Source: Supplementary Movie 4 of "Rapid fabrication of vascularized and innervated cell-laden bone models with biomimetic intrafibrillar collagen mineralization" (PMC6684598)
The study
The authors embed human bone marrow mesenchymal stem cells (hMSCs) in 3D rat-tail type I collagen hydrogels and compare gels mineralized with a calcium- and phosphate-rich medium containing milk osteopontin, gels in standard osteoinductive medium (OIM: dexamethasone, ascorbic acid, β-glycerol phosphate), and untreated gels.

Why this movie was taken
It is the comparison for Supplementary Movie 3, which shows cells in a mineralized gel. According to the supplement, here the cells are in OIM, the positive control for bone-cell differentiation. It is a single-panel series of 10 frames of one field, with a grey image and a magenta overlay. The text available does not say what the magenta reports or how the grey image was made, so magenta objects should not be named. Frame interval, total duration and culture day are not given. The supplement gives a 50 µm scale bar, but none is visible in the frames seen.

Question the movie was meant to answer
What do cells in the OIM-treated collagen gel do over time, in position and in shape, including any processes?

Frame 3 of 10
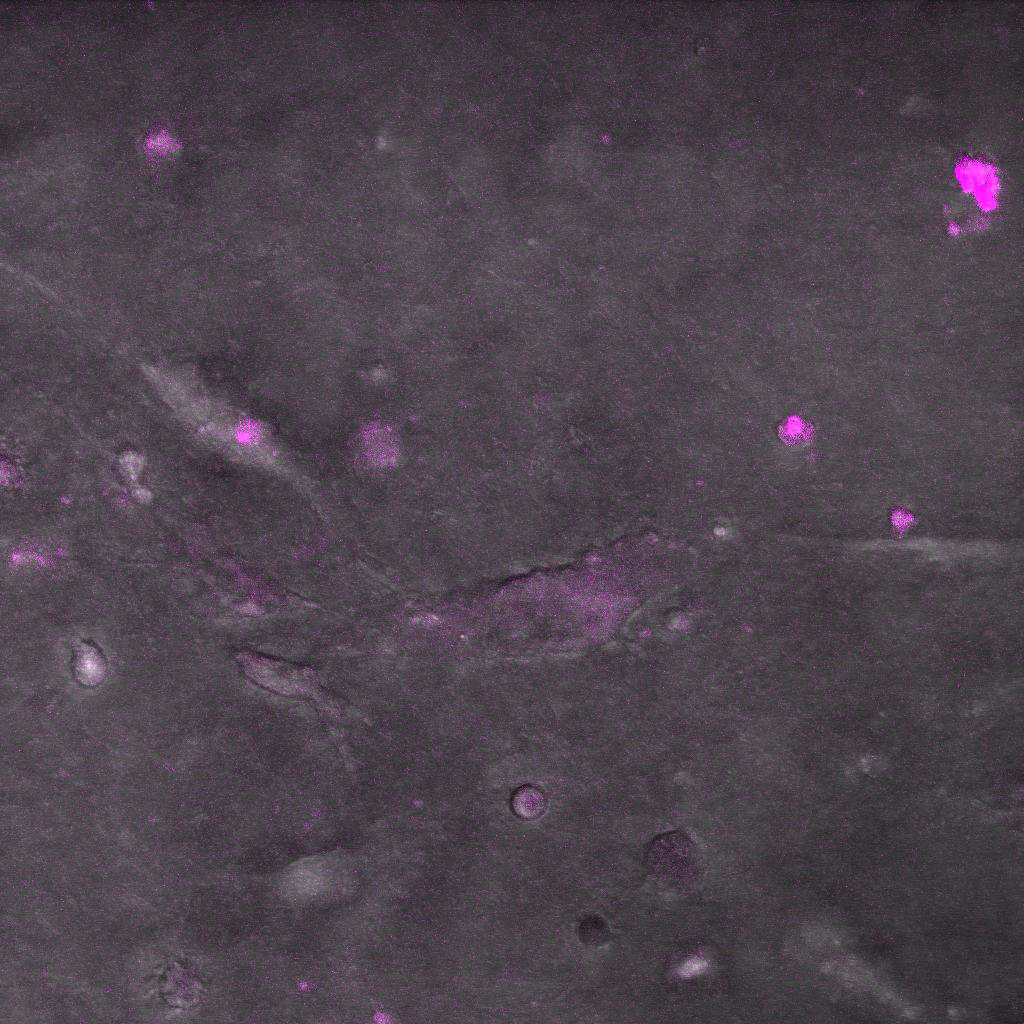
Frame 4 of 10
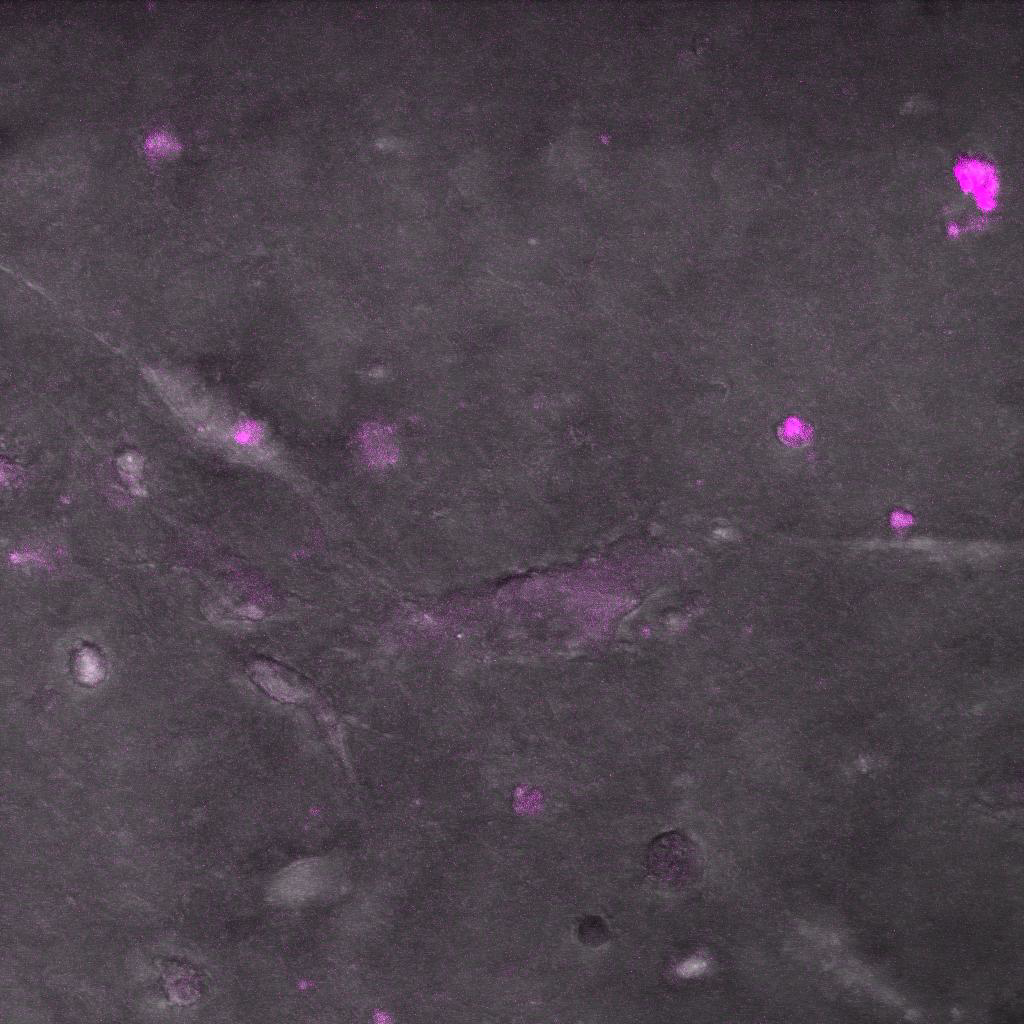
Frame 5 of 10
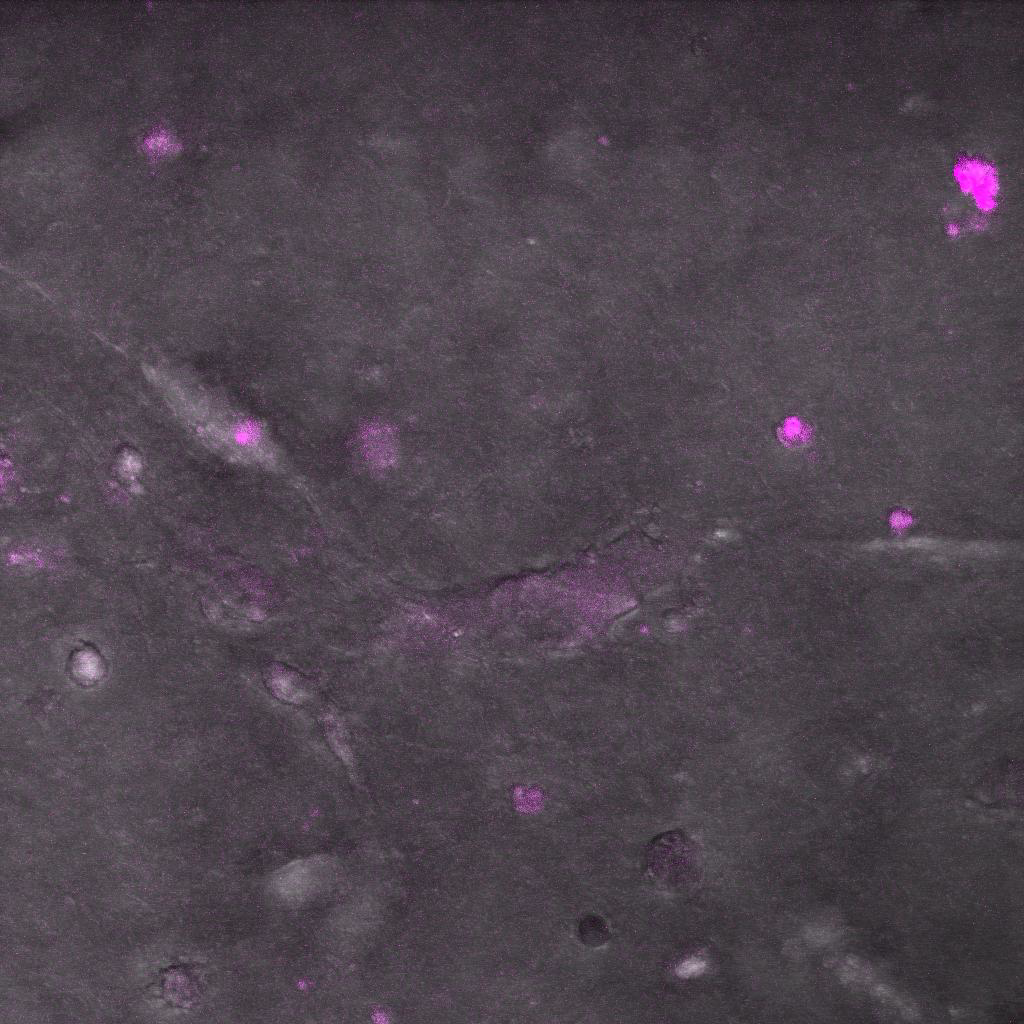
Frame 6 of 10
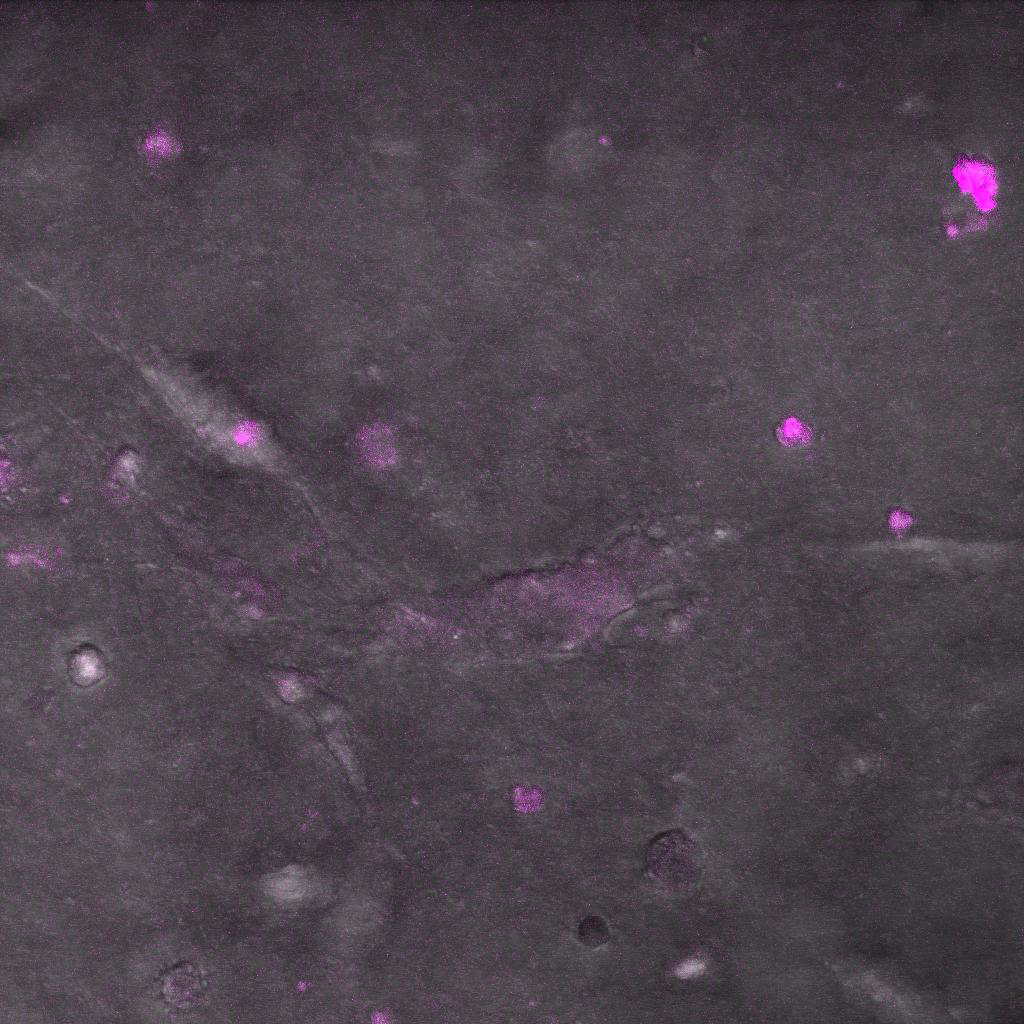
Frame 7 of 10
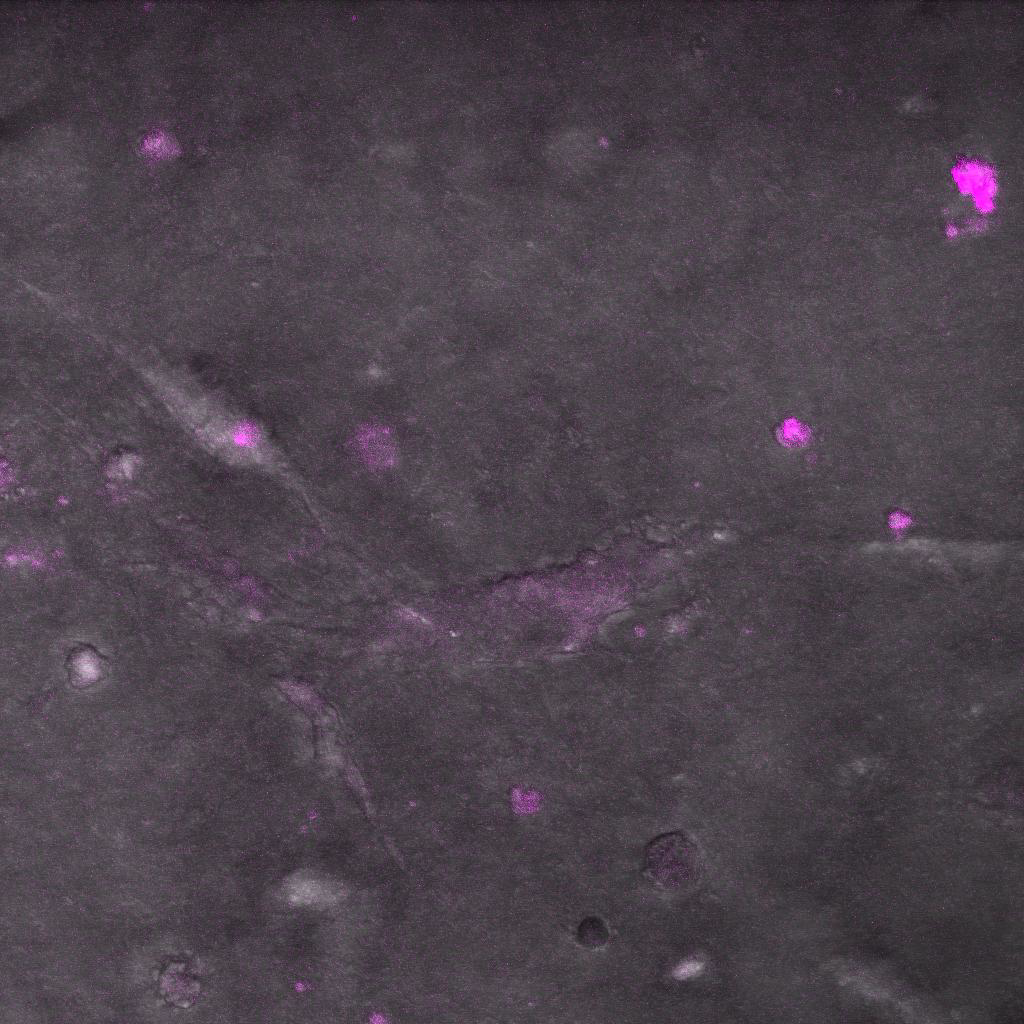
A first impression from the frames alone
A rounded body abruptly and lastingly loses its refractile rim while its overlay signal strengthens. Frames: a smooth, sharply rimmed sphere in frames 1-3 becomes a rimless, irregular patch with stronger overlay in frame 4. It stays in the same place and never regains its rim. A nearby dark sphere keeps its sharpness, which argues against a whole-field focus shift. Knowledge: a cell that loses membrane integrity loses refractive contrast and can take up a dye that intact cells exclude, or become more autofluorescent. Inference: single-step lysis of a rounded cell fits, and the timing would then give the moment of death. The overlay's target is unknown, so uptake cannot be claimed. Sinking in depth is the main alternative, though it would more readily dim the overlay than raise it.

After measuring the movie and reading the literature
One dye-labelled sphere abruptly loses its edge
In a collagen gel of human stem cells, one small shiny sphere (1 of 31 sharp-edged spots measured) lost its rim between two frames and stayed as an irregular patch about 1.6 times brighter in the overlay, which may be the rupture of a dying cell or fragment but was not tested as such.

What would decide the cause is missing: there is no membrane-integrity dye, no caspase reporter, no z-stack and no separate raw channels. The claim kept here is therefore about one object, seen once.

The movie shows human marrow stem cells in a collagen gel in osteoinductive medium. Below the large spread cell lies a smooth refractile sphere that already carries the overlay. Between frames 3 and 4 its rim vanishes and a brighter irregular patch stays in its place to the end. Edge contrast falls from about 4.1 to 1.9 and overlay rises 1.59-fold, for seven frames. Of 31 edge-rich spots only this one drops at frame 4; of 15 sizeable labelled bodies only this one steps up, although 3 of 13 small specks rise by 1.35-1.46. Drift, saturation and compression do not explain it.

Rupture of one rounded dying cell, or of a large cell fragment, is the most likely reading, at about 0.55. Loss of optical mass at rupture is well documented in flat culture, and the averaged later frames show a two-part remnant. Several results pull the other way. The original sphere blurred by about 3 pixels is as sharp as the remnant, so sharpness does not rule out a local change of depth; most other spots also lose a little edge; and no prompt halo of escaping label appears. In frame 3 the rim weakens while the overlay dips. At about 11 µm, by a borrowed scale bar, the object need not be a whole cell, and it may already have been dead.

The first reader could not name the overlay. The legend of Supplementary Figure 17, which pairs this movie with Movie 3, gives deep red cell tracker applied beforehand and 10-minute intervals. If Movie 4 followed it, this is not a dye that intact cells exclude. The rise is largest at the edge, compatible with redistribution or with less shadowing by the sphere; neither is tested. A published diffusible preload is lost at lysis, so retention would have to be assumed.

The paper shows no such event in Figures 2 and 3 or Supplementary Figures 15, 17 and 18, and its endpoint viability above 90% does not conflict with one death. Movie 3 has no counterpart. The change is real; its cause remains open, and if it is a death it is an ordinary one.

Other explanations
1. Sphere moved or rotated out of the focal plane: 0.22 (raised from 0.15 after). For: single plane; blur of about 3 px reproduces remnant sharpness; small field-wide loss of edge; overlay could rise if the labelled part entered the section. Against: only this body changes strongly, centroid fixed, no return in 7 frames, two-part remnant.
2. Two superposed objects, a refractile sphere or blister over a labelled remnant, the sphere leaving or bursting: 0.18. For: early overlay is centre-weighted, remnant is two-part, no leak halo. Against: no displaced sphere in the averaged 180 x 170 px neighbourhood. A burst blister shades into the best explanation.
3. Display, compression or whole-field artefact: under 0.05. Against: 30 other spots and 14 other sizeable bodies do not do this; cross-talk up to about 16%.
4. Fresh dye uptake or autofluorescence as cause of the overlay rise (sub-claim, not exclusive with rupture): about 0.2. For: coincidence with rim loss. Against: body already labelled; near plateau at the first later frame; tracker applied beforehand by the paired legend.

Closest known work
Nearest: PMC6994697 (opened by passages). Time-lapse quantitative phase imaging of apoptotic and lytic death; optical mass and density fall steeply at membrane rupture, in relation to propidium iodide. Same: abrupt loss of optical density. Differs: induced death in 2D cancer and prostate lines, integrity dye, hundreds of cells. Left as new: only the setting (one body in an osteoinductive collagen gel) and the overlay rise with rim loss, whose cause is untested.
PMC5216131 (opened by passages): apoptotic cells swell, balloon and lyse in time-lapse confocal.
PMC8720079 (opened by passages): preloaded dextran is significantly lost only in SYTOX Blue-positive cells; here the signal rises.
PMC12384366 (opened by passages): ethanol-killed HeLa cells rupture, leak and lose outline.
PMC5752838 (title and abstract only): review.
Searches in checks found no direct match for a preloaded tracker brightening at rupture or for filmed MSC death in collagen gels.

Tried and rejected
Rejected as sufficient: stage drift, strong whole-field focus change, saturation, clipping, compression cross-talk and a general overlay rise. Not rejected: local defocus, because a 3 px blur of the original sphere matches the remnant's sharpness; my earlier argument from a sharp remnant is withdrawn. Looked for and not found: a second event in this movie or Movie 3, a displaced sphere or swollen ghost, a prompt halo of leaked label.

